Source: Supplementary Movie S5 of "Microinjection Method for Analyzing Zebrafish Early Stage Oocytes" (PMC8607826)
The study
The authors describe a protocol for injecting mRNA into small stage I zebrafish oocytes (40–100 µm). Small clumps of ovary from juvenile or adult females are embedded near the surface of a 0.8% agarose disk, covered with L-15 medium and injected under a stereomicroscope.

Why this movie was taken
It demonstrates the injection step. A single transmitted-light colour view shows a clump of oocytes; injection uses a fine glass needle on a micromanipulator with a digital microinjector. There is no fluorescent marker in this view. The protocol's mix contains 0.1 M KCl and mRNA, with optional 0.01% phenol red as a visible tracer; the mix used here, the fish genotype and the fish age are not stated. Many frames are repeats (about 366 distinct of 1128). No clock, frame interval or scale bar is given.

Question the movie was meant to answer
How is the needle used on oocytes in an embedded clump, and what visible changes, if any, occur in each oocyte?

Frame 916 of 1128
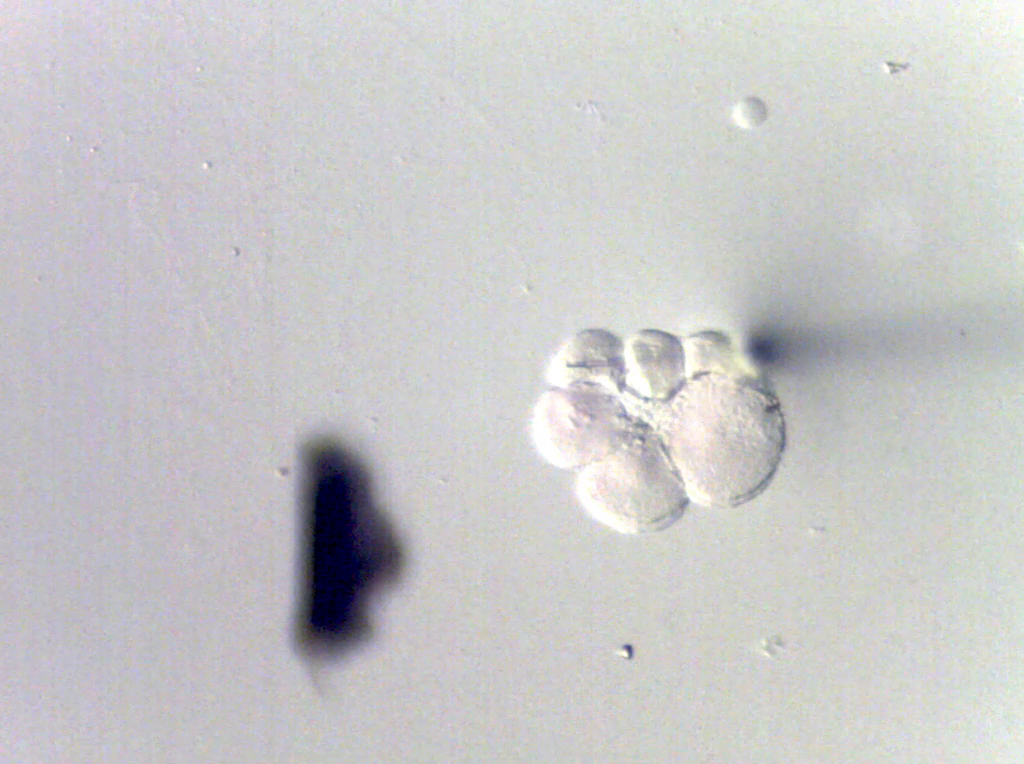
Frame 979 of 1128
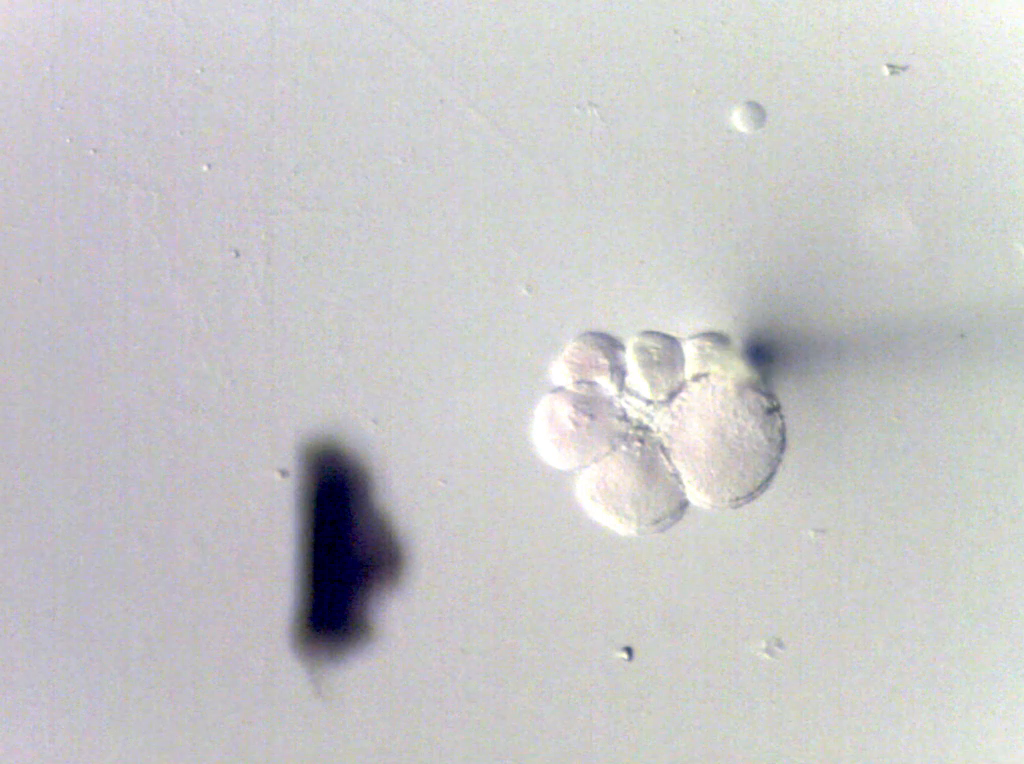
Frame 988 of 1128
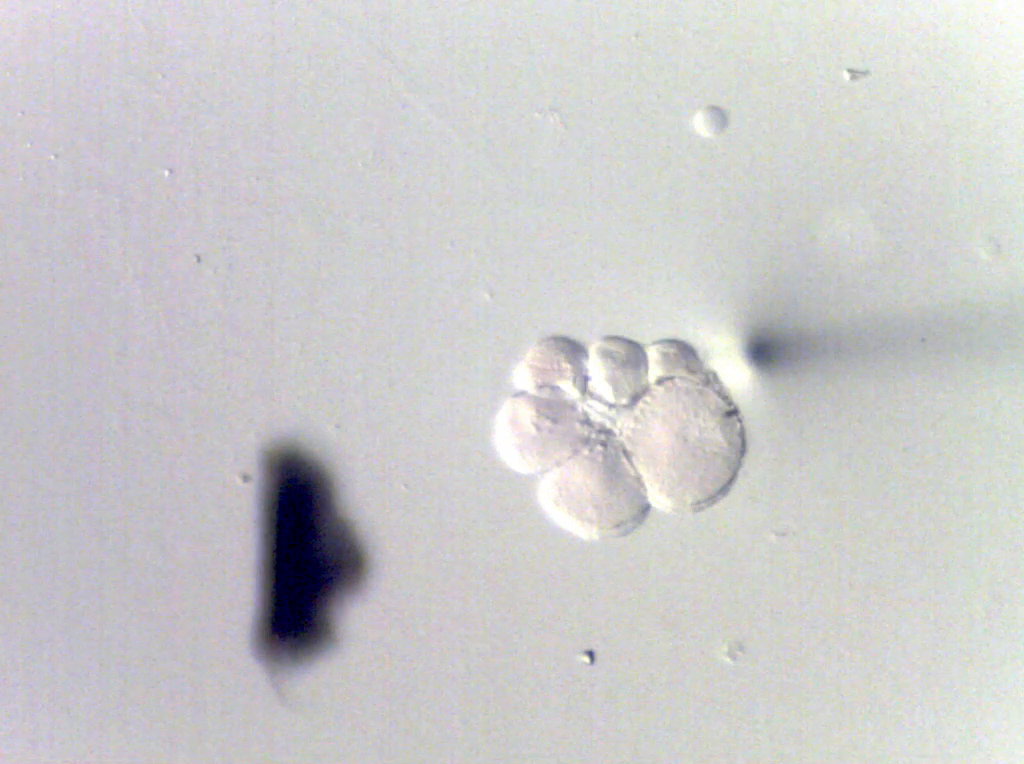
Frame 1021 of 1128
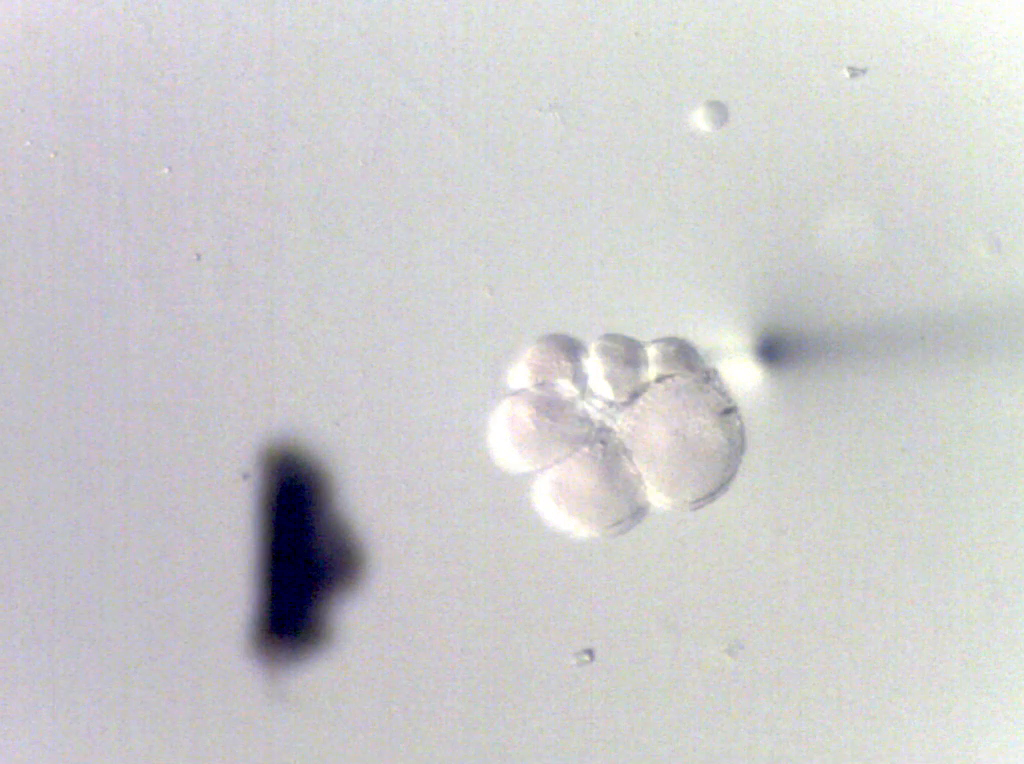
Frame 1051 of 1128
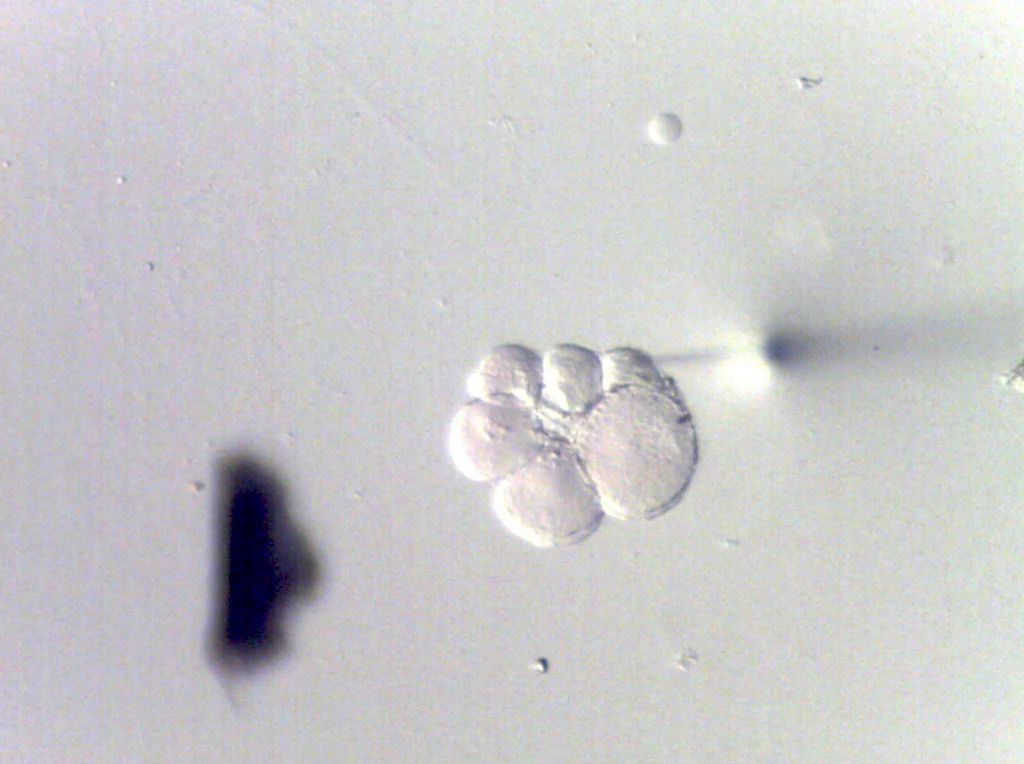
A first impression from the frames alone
Dose in the small oocyte disperses almost at once, while larger oocytes hold compact pools. Seen in frames and notes: the first, second and third doses begin as bounded pools that stay recognisable for many frames. The fourth begins as a streak, never forms a sharp drop, loses almost half its peak tint within the interval and soon reaches across much of the cell up to its outline. Inference: a shorter diffusion distance may explain this. Other explanations are a less crowded cytoplasm in a younger oocyte, release into the germinal vesicle (which fills a larger fraction of a small oocyte), or spread as a thin sheet beneath the follicle covering. These matter because nuclear or subfollicular delivery would defeat translation of injected mRNA even though the tint looks like success.

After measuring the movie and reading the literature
Small egg cell dilutes its injected dye sooner
In one clump of young fish egg cells, pink injection fluid faded from its peak somewhat sooner in the single small cell than in three larger ones; that cell received less fluid, as a thin streak with little room to spread, and the movie cannot show that its interior mixes any faster.

What cannot be settled comes first. There is one small dosed oocyte and three larger ones, in one movie, and two measures of spreading speed disagree. Whether the small cell mixes faster for its size therefore stays open.

Four oocytes in a clump receive a pink dose in turn. After registering the clump and subtracting each cell's earlier colour, the first three doses are compact pools with peaks of 0.20-0.23. The fourth, from frame 945, is a streak along the needle with peak 0.118. About 15 frames after its maximum it keeps 0.59 of peak, against 0.81-0.84. With the larger pools dimmed to match, it is lower than 3 of 3 at each of three delays, though each gap is only about one SD of its own noise, 0.12-0.13. An undosed neighbour shows no comparable signal. Source images change about every seven file frames, so 'at once' means one to three images, and the larger pools fade too.

Ordinary causes suffice. The small cell received 48 units of tint against 107-158. All four pools begin at 454-645 px, which is 6-11% of a large cell but 18% of the small one, so reaching the outline largely reflects cell size. Doses in cells 1 and 3 were still being refilled over two or three images; the fourth was one puff. Its total tint held for 60 frames: diluted, not lost.

On speed, a map fit with total tint conserved gives 2.0, 1.4, 1.4 and, for the small cell, 1.0 px² per frame. A peak-based estimate gives it 2.6-2.8, against 0.5-2.0 in the others, with lower limits of 1.0-1.5 and almost no upper limit. Fits with free gain were unstable and are set aside. Dose per diameter cubed was highest in the small cell, which counts against a simple size-matched dose.

Nuclear delivery is untested: the pool is roughly nucleus-sized for that cell, and phenol red passes nuclear pores. A subfollicular sheet is less likely, since the streak starts inside the outline and shows no rim.

The paper uses the tint only to show that injection happened; none of its figures shows the tracer at injection, and its other movies contain no injection. Slowed diffusion in frog oocytes, and oocyte size as a complication after injection, are in print. What remains is one dose curve, best read as ordinary dilution.

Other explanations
1. Intrinsically faster mixing in a younger, less crowded oocyte (about 10%). FOR: peak-based D of 2.6-2.8 in cell 4; lower than 3 of 3 larger cells in peak kept. AGAINST: conserved-tint map fit gives cell 4 the lowest value of the four; peak estimate has lower limits of 1.0-1.5, overlapping cells 1 and 2. Untested with matched doses.
2. Release into the germinal vesicle (about 13%). FOR: the pool is about 29-37 px across (half-areas 651-1051 px), 51-65% of cell diameter, roughly nucleus-sized by Fig 2. AGAINST: no sharp round border, and no nucleus can be outlined in cell 4. Phenol red is small enough to pass nuclear pores (established knowledge), so the tint cannot mark the compartment. Untested and not excluded.
3. Thin sheet under the follicle covering (about 7%). FOR: low contrast and wide. AGAINST: the streak starts inside the projected outline and shows no rim. Depth is unknown; untested.
4. Measurement artefact alone (about 5%). FOR: cell 4's ratio noise is 0.12-0.13, late half-areas are noise-inflated, frames after 980 are refocused. AGAINST: cell 4 is lower than 3 of 3 brightness-matched pools at 3 of 3 delays, and the undosed neighbour stays low.

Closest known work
Nearest opened: PMC8607826 (source, full text): same injections, dose advised relative to nuclear size; no analysis of tracer spread.
PMC11648914 (opened, passages): protein diffusion in Xenopus egg extract; cites earlier NMR work (Sehy 2002, not opened) that small molecules in Xenopus oocytes diffuse at about 45% of their rate in water. Same: ordinary slowed diffusion in oocyte cytoplasm. Differs: frog, calibrated, no injected doses compared by cell size.
PMC10889953 (opened, passages): oocyte size variability and substrate-dependent internal diffusion complicate kinetics after injection. Differs: frog transport assay, no imaged tracer.
PMC9508076 (not opened, abstract opening only): cytoplasmic organisation alters protein diffusion in frog extract.
No paper on tracer spread in zebrafish stage I oocytes was found. What is left as new is only one small cell's dose curve beside three larger ones.

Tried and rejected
- Reading fraction of cell filled as speed: rejected; absolute pool areas start alike.
- My earlier argument that free-gain fits show no size trend: withdrawn; the fits changed with the starting map and with time window.
- 'Same dose per cell size': kept only per projected area; per diameter cubed cell 4 received the most.
- Proving equal mobility in all four cells: failed. The conserved-tint fit and the peak-based estimate disagree.
- Frames after about 980 with the needle-in baseline: rejected; mean tint fell to near zero at stage moves but was 0.012-0.023 with a needle-free baseline.
- Tint-free holes beside pools 2-4 as nuclei: not pursued; they lie near the needle tip or track and were not tested.
- Conversion to µm²/s: not made; no scale bar or clock.

